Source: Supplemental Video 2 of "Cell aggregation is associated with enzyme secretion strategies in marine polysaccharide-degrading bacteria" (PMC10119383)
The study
The authors grow marine Vibrionaceae strains that differ in how much alginate-degrading enzyme (alginate lyase) they secrete, in batch culture and in microfluidic chambers, and follow growth and position of single cells. Alginate is a polysaccharide from marine algae.

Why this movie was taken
It is one of six movies, one per strain. This one shows Vibrio splendidus 12B01, known from earlier work to secrete low levels of alginate lyase, in one representative chamber (0.56 µm high, cells lie in a monolayer and can attach to the glass) fed with 0.1% alginate as sole carbon source at 25 °C. Cells were imaged by phase contrast; the frames show the computer segmentation on black, not fluorescence. Cells traced to the same founder cell share a colour. The paper does not say what the frequent dark blue means; it may mark objects not assigned to a tracked lineage (unsure). One frame every 8 min, clock 00:00 to 23:52 h. Scale bar 10 µm. Single panel.

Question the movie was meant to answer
How do the number of cells in the chamber and the positions of related cells change over time on alginate?

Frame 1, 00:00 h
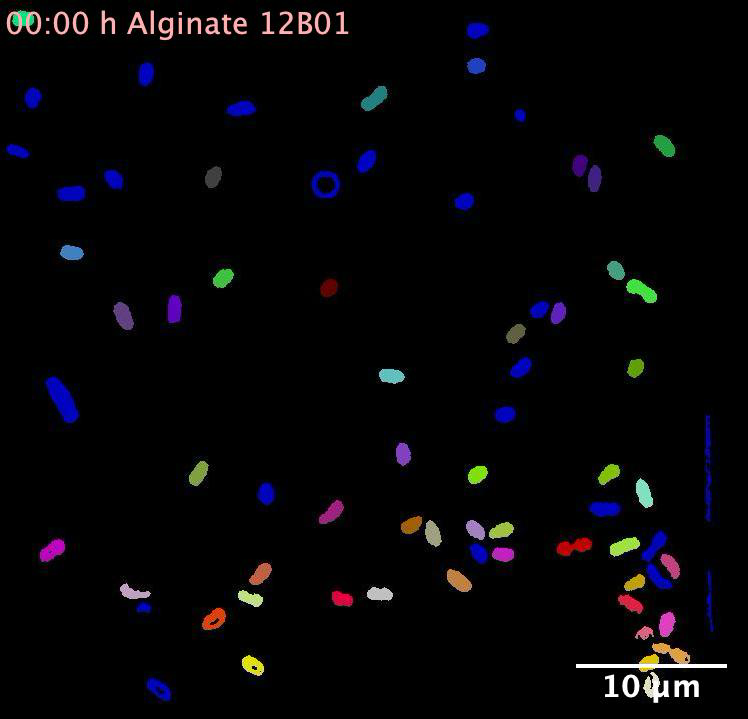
Each *Vibrio splendidus* 12B01 cell faces a food it must digest outside itself. Alginate chains are too large to import directly, so secreted alginate lyases cut them into oligomers. In alginate-degrading vibrios, these are taken up and processed inside the cell to feed central metabolism. Products released outside can diffuse or wash away, so a low secretor may depend on neighbours' enzymes and on staying near them; in well-mixed alginate culture this strain failed to grow below a threshold density (PMC6792450). With alginate as the only carbon source, cell number should report how well this digestion supports growth. The positions of relatives should report whether daughters stay attached beside their mother or swim off, as flagellated vibrios can.

At the start, the population is sparse: roughly 70 cell-sized objects, mostly short rods about 1.5–2 µm long, lie singly with open space between them. Nearly every tracked cell carries its own lineage label, so neighbours are counted as separate founders and no clonal clusters exist yet. Cells are denser toward one side of the chamber, probably from loading or local attachment. A few are long or pinched at the middle, consistent with division under way, perhaps carried over from pre-culture. The hollow ring and thin lines are probably segmentation errors or chamber edges. One frame cannot show whether cells are growing, attached or swimming.

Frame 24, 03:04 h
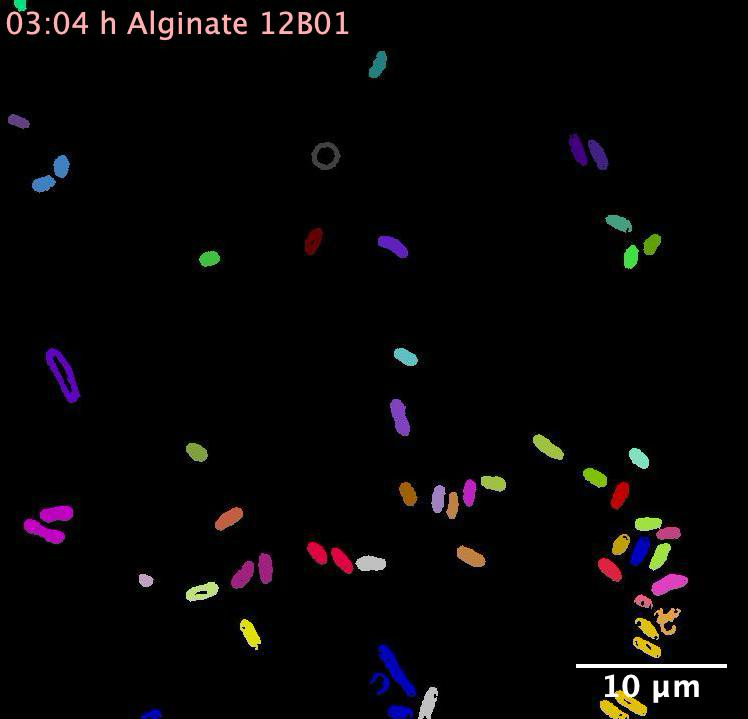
The cells are growing and dividing, but many cells leave, daughters among them, so division does not yet raise the count: it falls from about 70 objects to roughly 55. One rod lengthened until about 01:36, pinched at 02:00 and was two cells at 02:32, yet only one remains now. Other lineages likewise split and kept one cell, while a few stay as adjacent sister pairs. Many untracked rods in the open region vanished within the first hour. Swimming away or being carried off by the flow would explain these losses; lysis is not excluded. The remaining cells are probably loosely attached, since many pivot near the same spot.

Enlargement across many lineages suggests they obtain usable carbon, probably alginate oligomers, although carried-over reserves could contribute. If daughters keep leaving, neighbours sharing enzyme products would stay sparse. The shared shift of the whole field is drift, not migration. The ring and the long, barely changing object acquired labels from lost rods, so those lineage assignments are unreliable.

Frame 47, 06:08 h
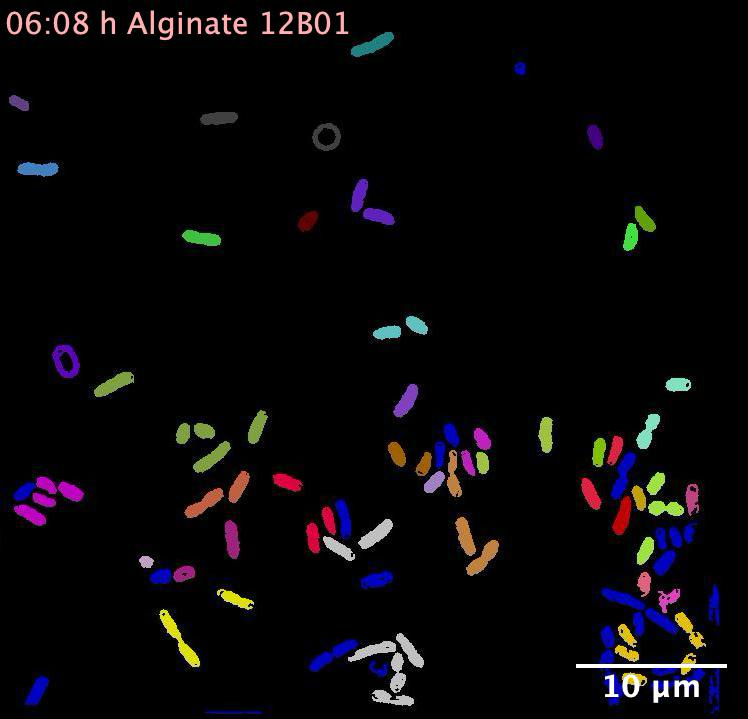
Growth and retention now outpace loss: the count rises from slightly over 50 objects to roughly 90, so the chamber is filling with small loose groups. Sustained elongation and division through 6 h make carried-over reserves a less likely sole fuel and favour growth on alginate products. One rod below the central group pinched at 04:08 and was two cells by 04:32; both had roughly doubled in length by 06:08. Some isolated cells elongated for all three hours without dividing, and a few barely grew. Denser neighbours may share oligomers, but initial cell-cycle stage could also explain this spread.

More sisters now stay within a cell length or two, probably held by surface attachment, though departure continues: one sister of a pair separated since about 04:08 was gone by 05:36. Cells also arrive. One labelled cell became three or four within 32 min, too fast for division, and a newcomer took the ring's label. Same-label clusters are therefore not always clones, and unassigned objects probably include relabelled daughters.

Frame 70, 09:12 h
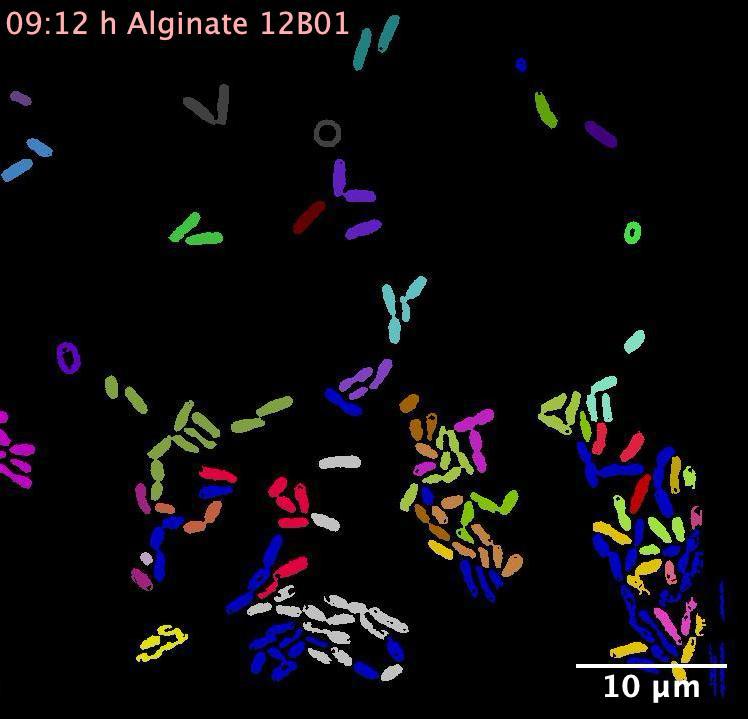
Growth and retention are now clearly outrunning departure: about 90–100 objects have become roughly 185, and scattered pairs have merged into packed patches. Isolated cells grow too. Several lone rods in the open region split by 07:12 and kept both daughters beside each other, and a pair near the centre became four by 08:40. Close neighbours are therefore not strictly needed. These cells probably use oligomers from their own lyase or ones diffusing through the chamber.

Sisters often lie side by side or in a V, which suggests new poles swing apart while surface attachment holds both cells. Departure persists: one outlying rod divided by 06:40, lost a sister by 07:44, and the survivor divided again by 09:12, giving a cycle of roughly 2.5 h. A compact like-labelled group of about nine rods at the outer margin slides as a unit until part of it lies beyond the edge of view.

Arrivals also build the patches. The lower central group gained several rods between 08:08 and 08:40, while an unassigned chain linking it to the dense side broke up. The largest lineage's label also spread too fast for division alone, so patches are mixed and label counts overstate clonal growth.

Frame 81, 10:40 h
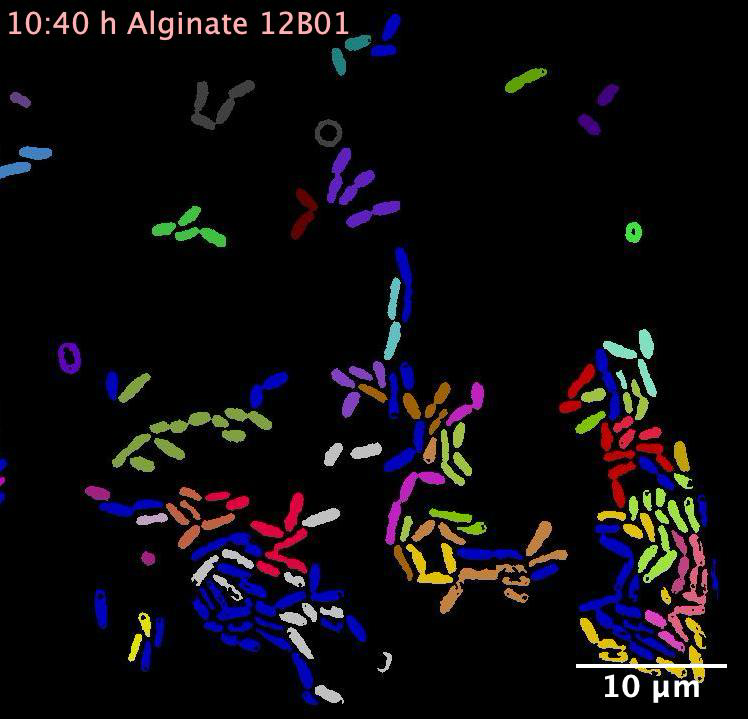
Attached cells are dividing again and mostly keeping their daughters, so the count climbs from about 185 objects to roughly 230. In the open region, about a dozen cells become two dozen, mostly between 09:52 and 10:40, with no obvious single departures. Several pairs that formed by about 07:12 are now quartets, suggesting a cycle near 3 h. Even these isolated cells evidently receive enough usable carbon, though one small cell at the margin still shows no growth.

Loss here happens as a group: the compact clone at the outer margin finishes sliding out of view and is gone by 10:40, while the rest of the field stays in place. Staying with relatives therefore does not guarantee a firm hold on the glass; flow, or pushing from outside the field, could have carried it.

Daughters open into Vs or fans, consistent with surface contact holding them while elongation pushes their poles apart. One side-by-side stack opened into an end-to-end arc between 09:28 and 09:44, too fast for growth alone, so flow or motility probably contributed. The central patch loosened around gaps, while the lower patch packed into aligned rows and met its neighbours by 10:40.

One labelled sister became unassigned, then its daughters regained the label, supporting the view that unassigned objects include relatives.

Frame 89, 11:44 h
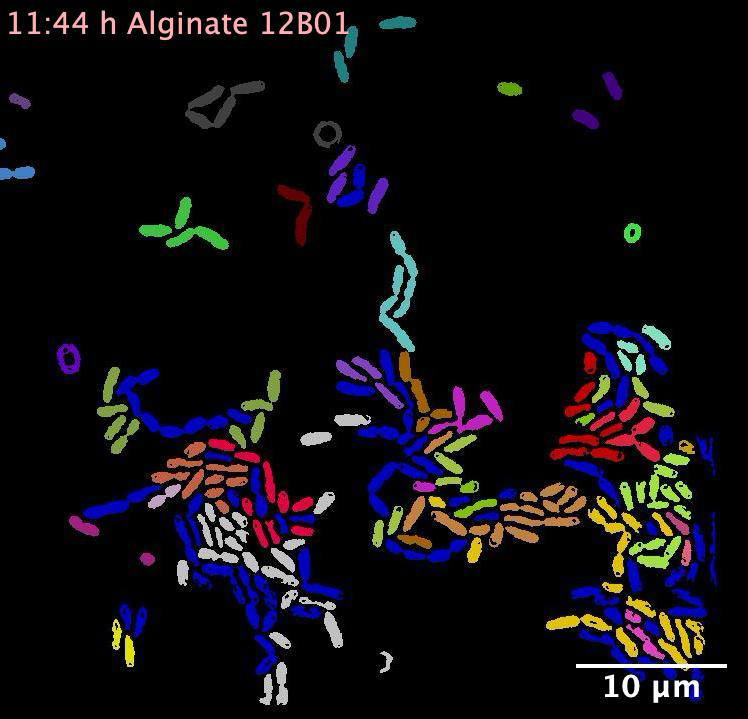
The attached cells keep growing and are joining up their patches, as the count climbs from about 230 objects to roughly 275. The lower central group reaches toward the dense side: its splayed outer cells fold into parallel rows, and rods from the facing patch extend to meet them, closing a gap of about 2 µm. Parallel packing is what elongating rods pushing on one another in a monolayer would produce, though flow or loose attachment may help. The long arc beside the lower patch sags onto it, so neighbouring groups become mixed. Such contact may let more cells share oligomers, but sharing is not measured here.

In the open region, most rods lengthen rather than divide, fitting the roughly 3 h cycle. Loss resumes there: one pinched rod is a single short cell by 11:04, and a nearby six-cell group loses one member. Retention remains incomplete.

Many unassigned cells in the lower patch regain its lineage label, so label growth there overstates division.

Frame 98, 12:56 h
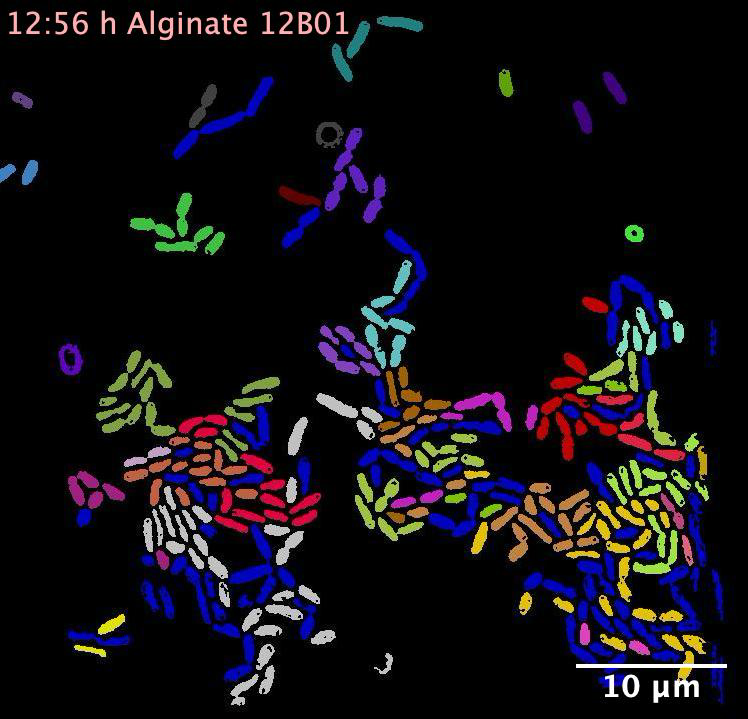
The attached cells keep dividing, and growth has now joined the lower central patch to the dense side in one continuous sheet, as the count rises from about 275 objects to roughly 360. The contact reported at 11:44 was not yet secure: the row's end splayed again by 12:08, then repacked against its neighbours by 12:32. On the dense side, a side-by-side stack opened into a fan pointing into free space by 12:48, probably because dividing rods pushed apart where nothing confined them.

Well-separated cells still keep pace. One quartet in the open region became about seven, mostly after 12:16, supporting a cycle near 3 h and an adequate supply of usable carbon outside the patches. Attachment remains flexible: a lone rod between two patches pivoted upright between 12:16 and 12:32, probably through flow or motility.

The outermost cell of the fan took the central arm's label by 12:56 without moving appreciably, so this is a tracking swap, not migration.

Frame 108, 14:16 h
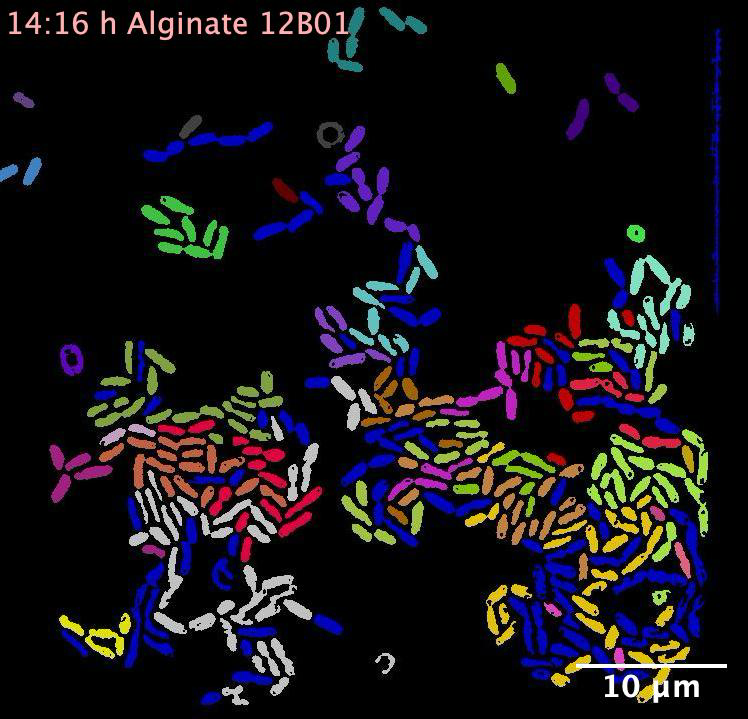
The attached cells keep growing and bridge another gap, as the count rises from about 360 objects to roughly 430. The central arm lengthens to touch the fan by 13:12, and the junction holds while its rods rotate, leaving a cell-free pocket between this bridge and the lower sheet. Elongation and division probably drive the joining. Contact also passes the arm's label to fan cells, so label spread there is not clonal growth.

Cells still exchange between groups: a rod lies free in the pocket by 13:52, turns through a right angle within 8 min, and a like-labelled rod sits on the facing sheet by 14:16. Motility or flow probably carried it across, though relabelling is possible. On the left patch, a splayed group folds against its neighbours between 13:12 and 13:20, faster than growth allows.

In the open region, the topmost trio becomes about six. The rod in full view of the pair near the margin grows more slowly, from about 1.9 to 2.2 µm, while the small marginal cell beside it stays near 1.65 µm. Non-growth is therefore probably specific to that cell rather than shortage alone.

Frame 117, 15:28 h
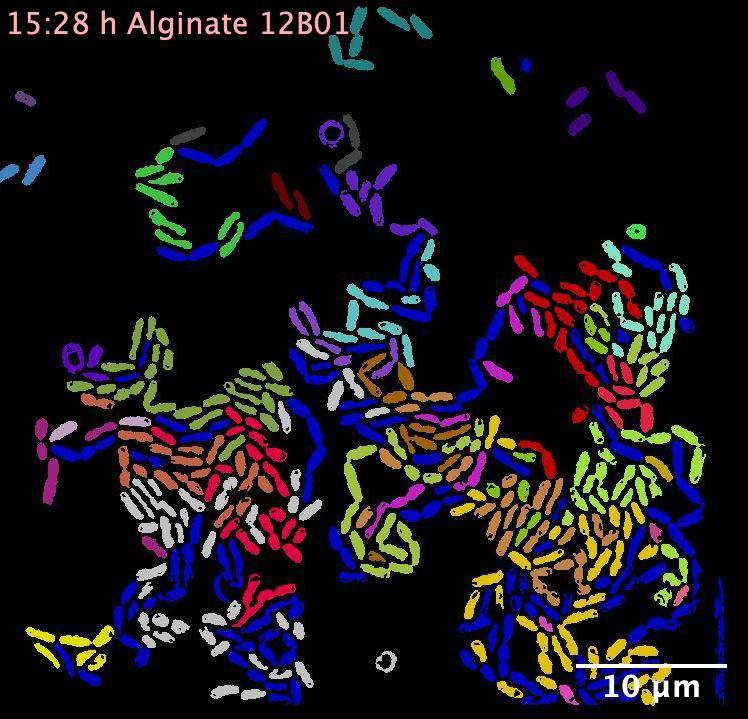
The attached cells keep growing and dividing, and the count rises from about 430 objects to roughly 510, though touching outlines make this approximate. Much of the new contact is now end to end. The bridge between the central arm and the fan turns steeply and lengthens into a chain, still enclosing the cell-free pocket, where one lone rod barely grows. The lower central patch extends a similar chain that curls into a hook by 15:28. Poles that stay together after division, through adhesion or late separation, could explain these chains, and flow could bend them.

In the open region, a compact group of about nine rods loosens, then opens into a C between 14:56 and 15:04, too fast for growth. By 15:28 its ends meet chains above and beside it, so three groups form one arc. Nearby, a trio becomes four.

The small marginal cell still fails to grow. The jump of one chain's label to cells beside the ring is a tracking swap.

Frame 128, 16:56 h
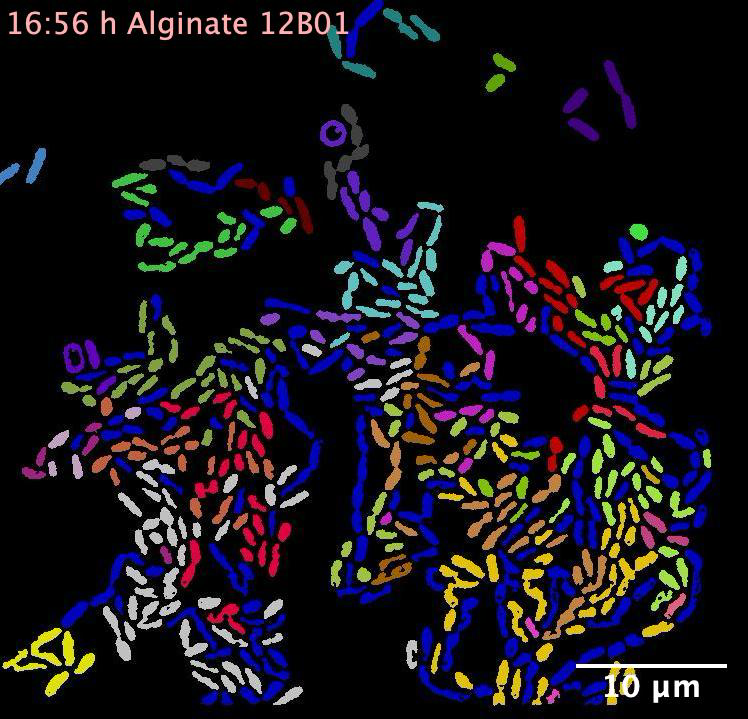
The attached cells keep dividing and now join the left patch to the central arm, so clones that settled apart form one nearly continuous network. The count rises from about 510 objects to roughly 580, less certainly because narrower outlines at 16:56 reflect segmentation or focus rather than shrinkage. Rods at the arm's edge line up into a row that reaches the left patch between 16:16 and 16:40.

The hook straightens into a long end-to-end chain and its loop fills with rods, probably as elongation pushes on cells still held at their poles. The C-shaped group briefly extends toward the left patch around 16:16, draws back by 16:40, and its chains close into a ring. The bridge to the fan also swings up against the central arm, faster than growth allows, so flow or motility probably helps.

In the open region, one isolated rod divides and keeps both daughters. The small non-growing marginal cell, unchanged in place and shape at 16:48, is simply not outlined at 16:56; a missed outline is likelier than detachment.

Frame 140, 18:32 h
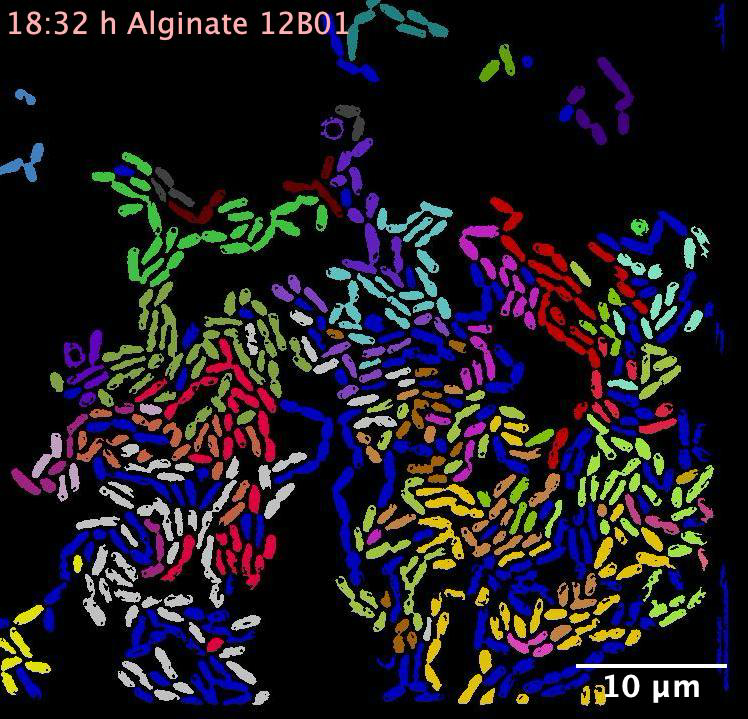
The attached cells keep growing and dividing, and they now absorb the formerly separate open-region group, as the count rises from about 580 objects to roughly 690. The left patch extends rods toward that group across about 2 µm, meeting it by 18:00 and holding on. The group's ring breaks open, and its upper chain folds onto the lower row between 18:00 and 18:32, while its other end reaches the central arm, enclosing a new pocket. Lower down, elongating rods fill the gap between the central column and neighbouring lobe by 18:16. The slow filling fits growth pressure; the faster folding probably needs flow or motility.

Well-separated cells still divide: the outlying group of four becomes about seven, so usable carbon still reaches beyond the sheet. One of the slow-growing marginal pair also divides. The small cell near that pair keeps its 1.65 µm length; its new sharing of the pair's label is a tracking swap, not descent.

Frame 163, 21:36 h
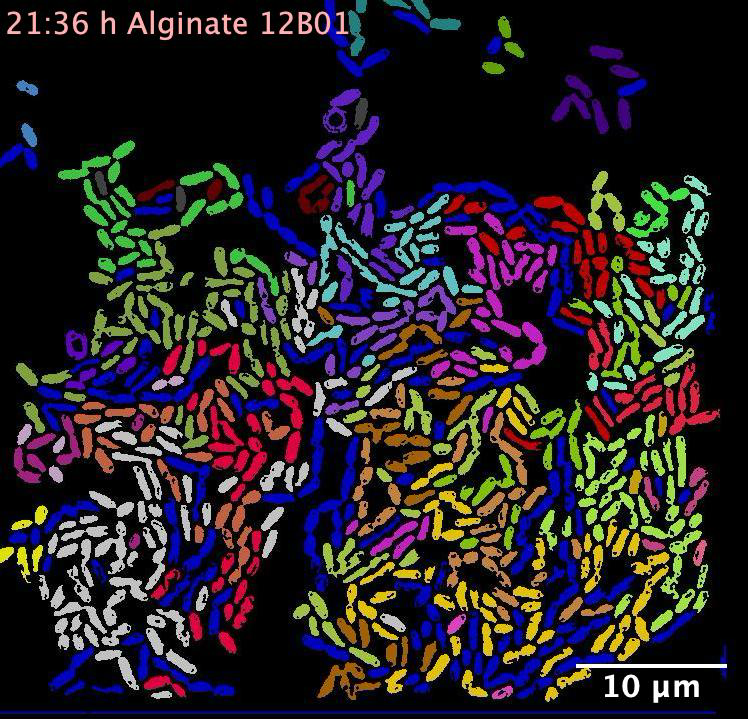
The attached cells keep growing and dividing, but the network now mainly fills in, as the count rises from about 690 objects to roughly 860. This net rise lags far behind a 3 h cycle, and elongation itself has slowed, even away from the sheet. The outlying group goes from about seven to eight or nine cells, and its summed cell length, which doubled about every 4 h up to 16:56, now rises at a pace nearer 6 h. The isolated pair born around 16:16 divides only near 21:12, after about 5 h. Crowding cannot explain slowing in cells with free space around them; less usable carbon reaching them, or accumulated waste, might.

The central arm and fan knit together along their upper edge by 20:32, while their pocket persists. The lower-left rods curl into a loose whorl, and the bottom group packs against it between 21:04 and 21:36, faster than growth allows. The left group's link to the arm, joined by 18:32, opens again, so contacts remain reversible.

Like-labelled cells still form neighbourhoods with interleaved borders, consistent with daughters staying near mothers.

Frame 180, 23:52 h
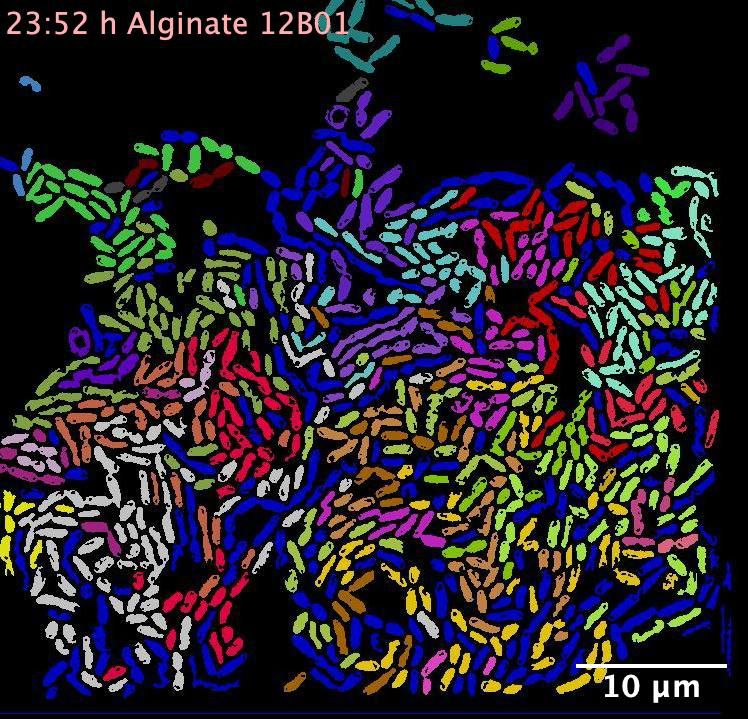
The attached cells are still growing and dividing at the end of the movie, now mostly by filling gaps, as the count rises from about 860 objects to roughly 970. The slowdown noted earlier deepens: a 3 h cycle would have added far more. The outlying group goes only from eight or nine to about ten, and its summed length now grows at a pace of about 9 h per doubling, so crowding is not the whole explanation. The marginal non-grower stays undivided.

The left group's link to the central arm closes again by 22:00. Its upright column then tilts outward, mainly after 22:40, and lines up as a row reaching the marginal cells by 23:52. Below it, rods pack into parallel rows and spread outward, probably under growth pressure, while rods of another lineage help bridge the upper cleft to the central sheet. Attachment stays loose: a void of about 3 µm opens in the lower sheet after 23:04, through rearrangement or detachment.

Overall, about 70 scattered cells became a nearly continuous sheet of neighbouring, intermixed lineages. The late switch of the arm's hook to another label is a tracking swap.

